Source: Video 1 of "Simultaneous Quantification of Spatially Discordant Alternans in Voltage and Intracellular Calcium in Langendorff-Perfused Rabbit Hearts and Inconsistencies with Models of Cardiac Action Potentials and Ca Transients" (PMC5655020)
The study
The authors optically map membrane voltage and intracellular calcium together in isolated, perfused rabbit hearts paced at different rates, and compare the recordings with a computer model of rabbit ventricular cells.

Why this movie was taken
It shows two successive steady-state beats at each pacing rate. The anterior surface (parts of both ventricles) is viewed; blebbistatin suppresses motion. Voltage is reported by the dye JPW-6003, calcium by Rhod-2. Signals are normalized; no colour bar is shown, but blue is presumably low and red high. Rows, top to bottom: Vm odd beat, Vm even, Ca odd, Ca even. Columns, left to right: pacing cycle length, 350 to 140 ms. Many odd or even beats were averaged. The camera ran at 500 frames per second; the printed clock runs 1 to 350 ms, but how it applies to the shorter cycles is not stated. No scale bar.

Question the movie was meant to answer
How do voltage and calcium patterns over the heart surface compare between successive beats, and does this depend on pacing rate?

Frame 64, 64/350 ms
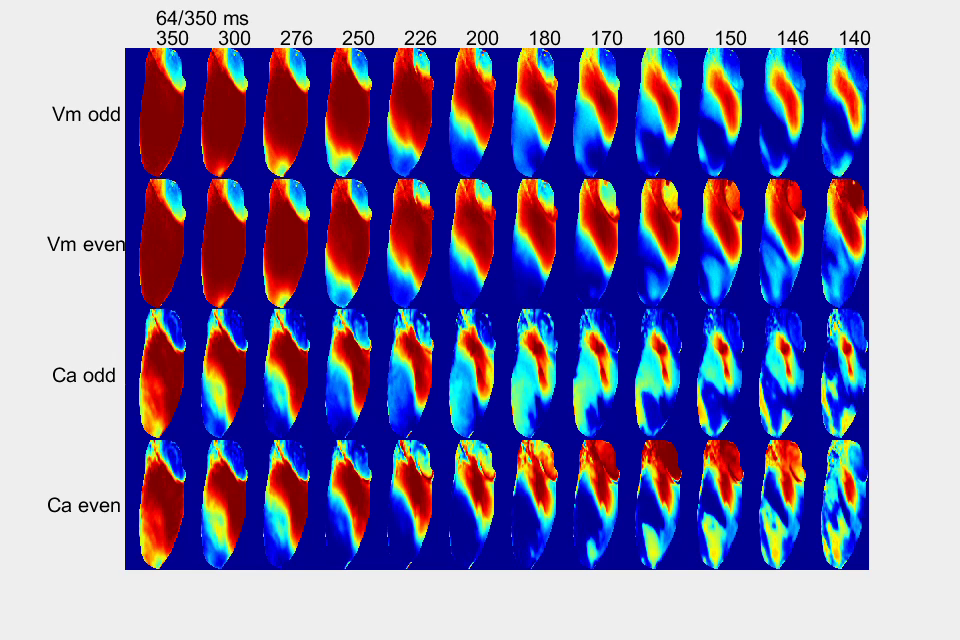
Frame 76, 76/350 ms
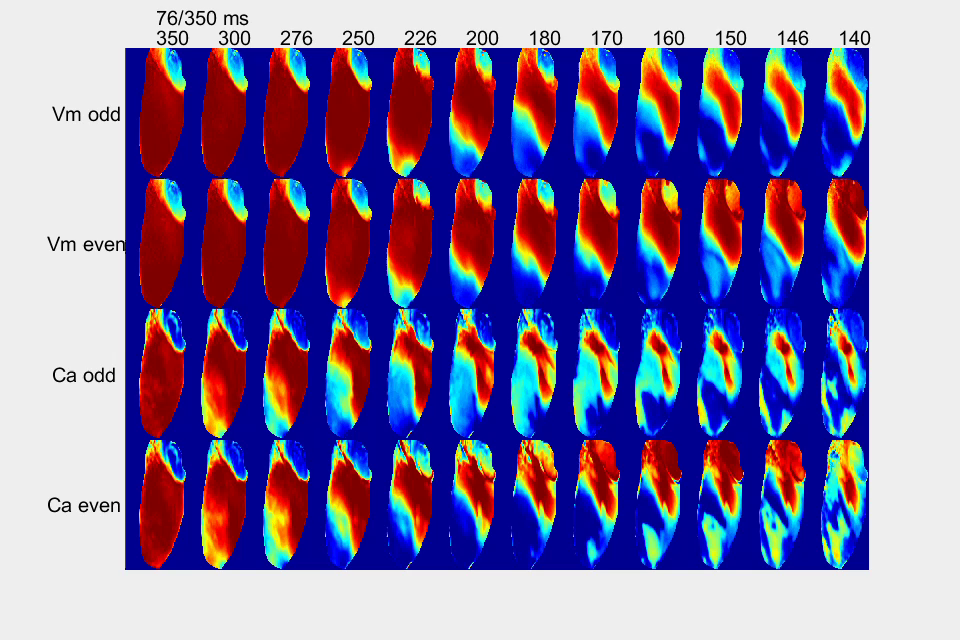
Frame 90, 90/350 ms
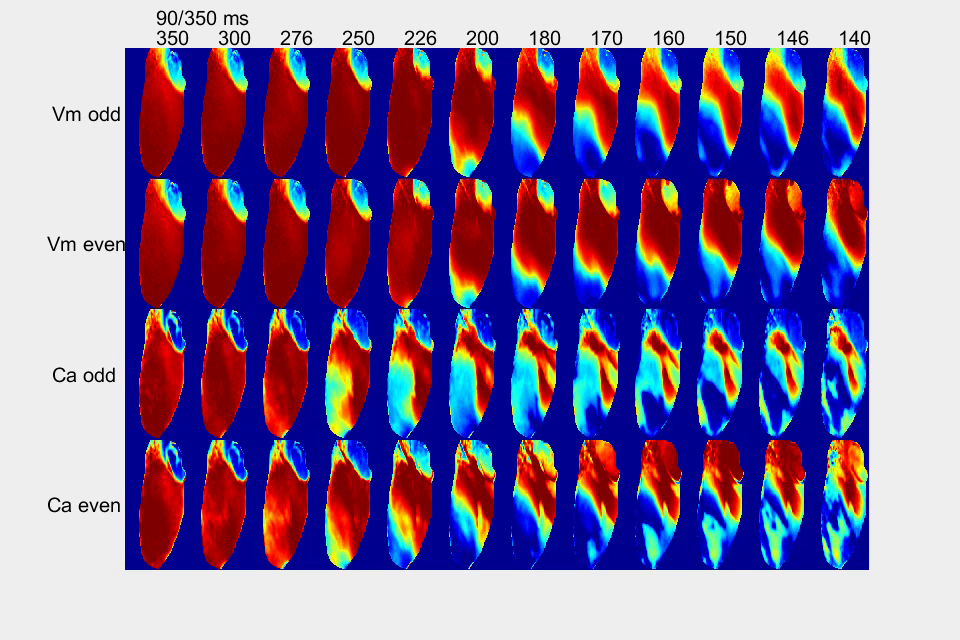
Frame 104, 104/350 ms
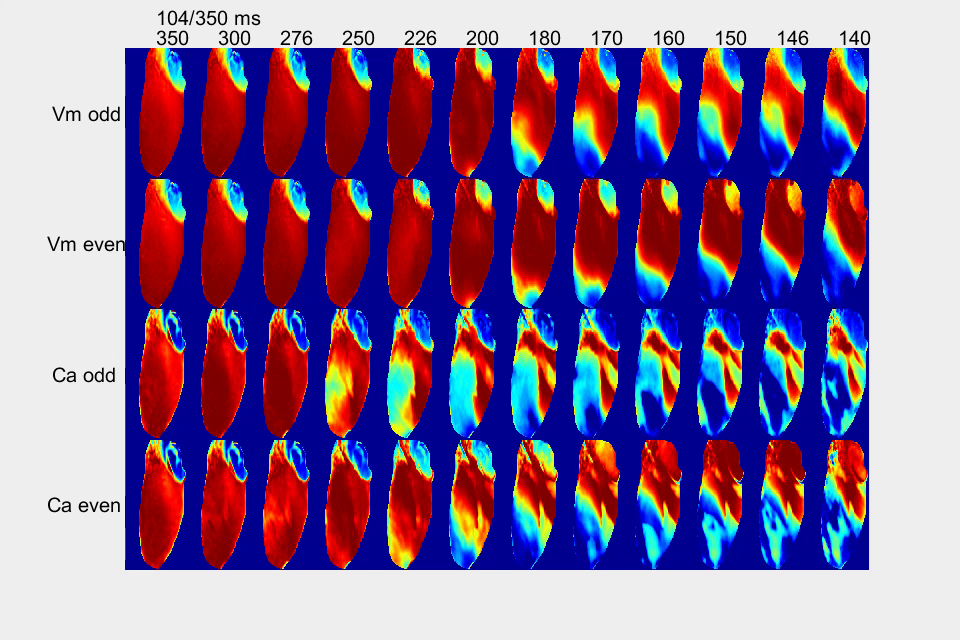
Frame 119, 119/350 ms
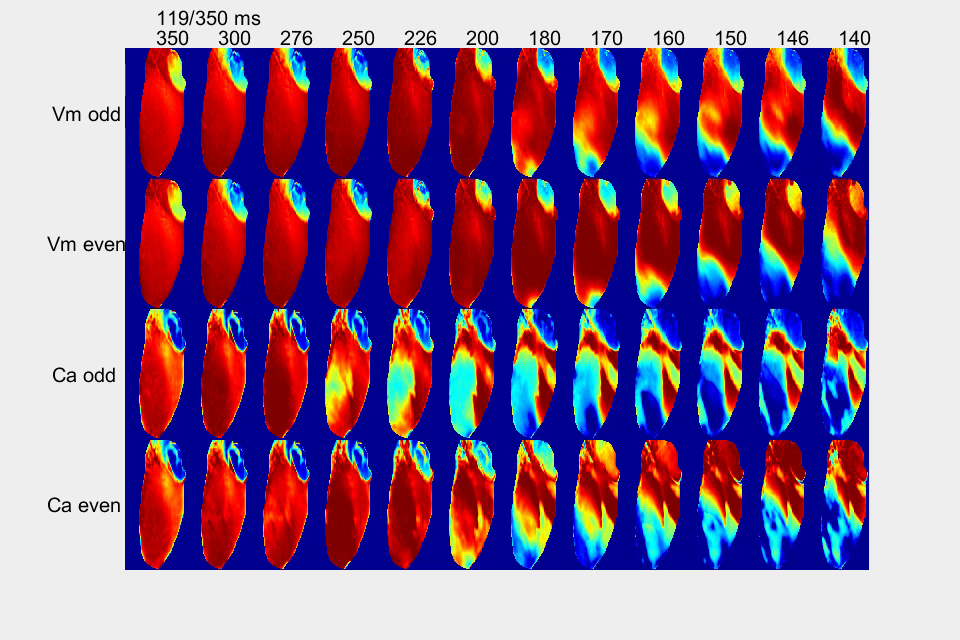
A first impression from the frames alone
Calcium discordance appears before conduction alternates measurably. Seen: at 226-200 ms the right-hand strip has high calcium on the odd beat while the free wall has its high calcium on the even beat. Yet at 226 ms the odd and even waves differ by only about 2 ms, no more at the apex than in the free wall, and the large lag (9 ms or more) appears only from 180 ms. Established: one classical route to discordant alternans requires conduction velocity to differ progressively along the path. Inference: that route is unlikely to have produced this first border. Tissue differences in calcium cycling, or an instability of calcium coupled to voltage, fit better, with conduction contributing to the later lower-wall patches.

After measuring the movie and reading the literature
Calcium border precedes conduction alternans, only faintly
In one rabbit heart paced from the base, a strip of muscle began to alternate its calcium out of step with the neighbouring wall, weakly at 226 ms, when no conduction difference between beats could be separated from a timing offset, and clearly at 200 ms, when a 2-3 ms difference was probably already present; the border was missing when the same heart was paced from the apex.

First, what could not be settled: the claim concerns cause, and the tests that would decide it (removing conduction restitution, watching the phase flip beat by beat, other hearts) cannot be run on one averaged movie. What follows is one heart, one base-paced recording and one apex-paced recording.

The border is real. At 200 ms the right-hand strip has its larger calcium transient on the odd beat and the wall on the even beat (+0.22 against -0.49). At 226 ms the strip's reversal is faint: 177 of 338 pixels exceed the no-alternans range. Action potential duration reverses across the same border, and large calcium goes with long action potentials, which argues against the negatively coupled instability.

The timing claim narrows. The movie clock is stretched at short cycles, so lags must be rescaled. The 2 ms lag at 226 ms is not good evidence of conduction alternans: nearly the same map, sign reversed, occurs at 350 ms where nothing alternates. The calcium sign flips at the same rate step, so I infer that odd and even were relabelled. On that basis strip and wall differ by 0.4-0.6 ms at 226 ms, about 3 ms at 200 ms and 9 ms at 180 ms, at three thresholds. If there was no relabelling the residue at 226 ms would be 4.6 ms, in the wrong direction for conduction restitution. At 200 ms a progressive lag of 1.3-2.5 ms is visible even uncorrected, so the reader's own refuter appears there. The ordering therefore rests on 226 ms alone.

Geometry is mixed. At 226 ms, pixels activated in the strip's time window include both phases (799 and 161 of 1179), and the border barely moves from 226 to 160 ms. But resting action potential duration predicts the sign no better than activation time does at 226 or 200 ms, contrary to my first reading of a check. And apex pacing of the same heart gives no such border down to 170 ms, despite a similar duration difference. A fixed tissue difference is not enough.

I slightly prefer a border that begins without measurable conduction alternans and is then reinforced by it (about 40%), over a conduction-led border (about 33%).

The paper plots the border from 200 ms and reports pacing-site dependence without testing conduction. Stationary, oblique, site-dependent nodes and the dispute over their cause are published (PMC3630331; PMC3877395). This adds one faint rate step in one heart.

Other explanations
1) Conduction restitution formed the border (about 33%). For: depends on pacing site; lag at 200 ms when the border becomes clear; sign predicted as well by activation time as by APD at 226 ms; fibres, 3D paths and small heterogeneities can misalign or pin nodes (PMC3630331). Against: 0.4-0.6 ms after correction at 226 ms; both phases at matched activation times; no retreat toward the pacing site.
2) Fixed regional calcium-cycling difference alone (about 7%). For: static node. Against: absent with apex pacing.
3) Fluctuation and coarsening of calcium phase with positive coupling (Sato 2013, PMC3877395) (about 15%). For: large Ca goes with long APD, static and oblique node. Against or untested: it predicts node positions that vary between runs; no repeat run exists.
4) Turing-type negative coupling (about 3%). Against: Ca and APD alternans correlate positively, r 0.94 (226) and 0.88 (200).
5) Artefact: not credible for the calcium border at 200 ms (per-pixel, flat null column); it is the likely source of the 2 ms lag at 226 ms. Optical blur across the border is not excluded for the weak 226 ms strip, but blur would not reverse sign.

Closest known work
PMC3630331, Gizzi 2013 (opened) is nearest: canine RV voltage mapping; alternans begins in part of the tissue, nodal lines mostly stationary (78% on epicardium), in any orientation, changed by pacing site; reviews conduction versus heterogeneity and warns node behaviour cannot identify mechanism. Different: dog, no calcium. 
PMC5655020 (source, opened): same data; plots the border from 200 ms.
PMC3877395, Sato 2013 (opened in passages): simulation of discordance without conduction restitution, positive coupling, static nodes.
PMC6516663 (opened in passages): rabbit dual mapping of Ca/voltage alternans and conduction, aimed at VF and verapamil.
PMC1751420, Hayashi 2007: not available; known through PMC3630331, which says it favoured conduction restitution in rabbit.
Left as new: only the faint 226 ms border with its lag bound, in one heart.

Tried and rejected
Raw 2 ms odd-even lag as conduction alternans: rejected, similar map at 350 ms and a constant one in Movie 2. Clock as true ms in every column: rejected. Fixed tissue border as sufficient: rejected by Movie 2. Border set by resting APD better than by activation time: NOT supported by the sign-only test at 226 and 200 ms. '100% of time-matched wall pixels opposite': dropped as circular because the wall mask was chosen by calcium sign; replaced by all pixels. Discordance at 250 ms: strip median +0.015, within null. Part of a check failed after its 160 ms result (apex sign-only test not obtained); its remaining parts were rerun in a check.

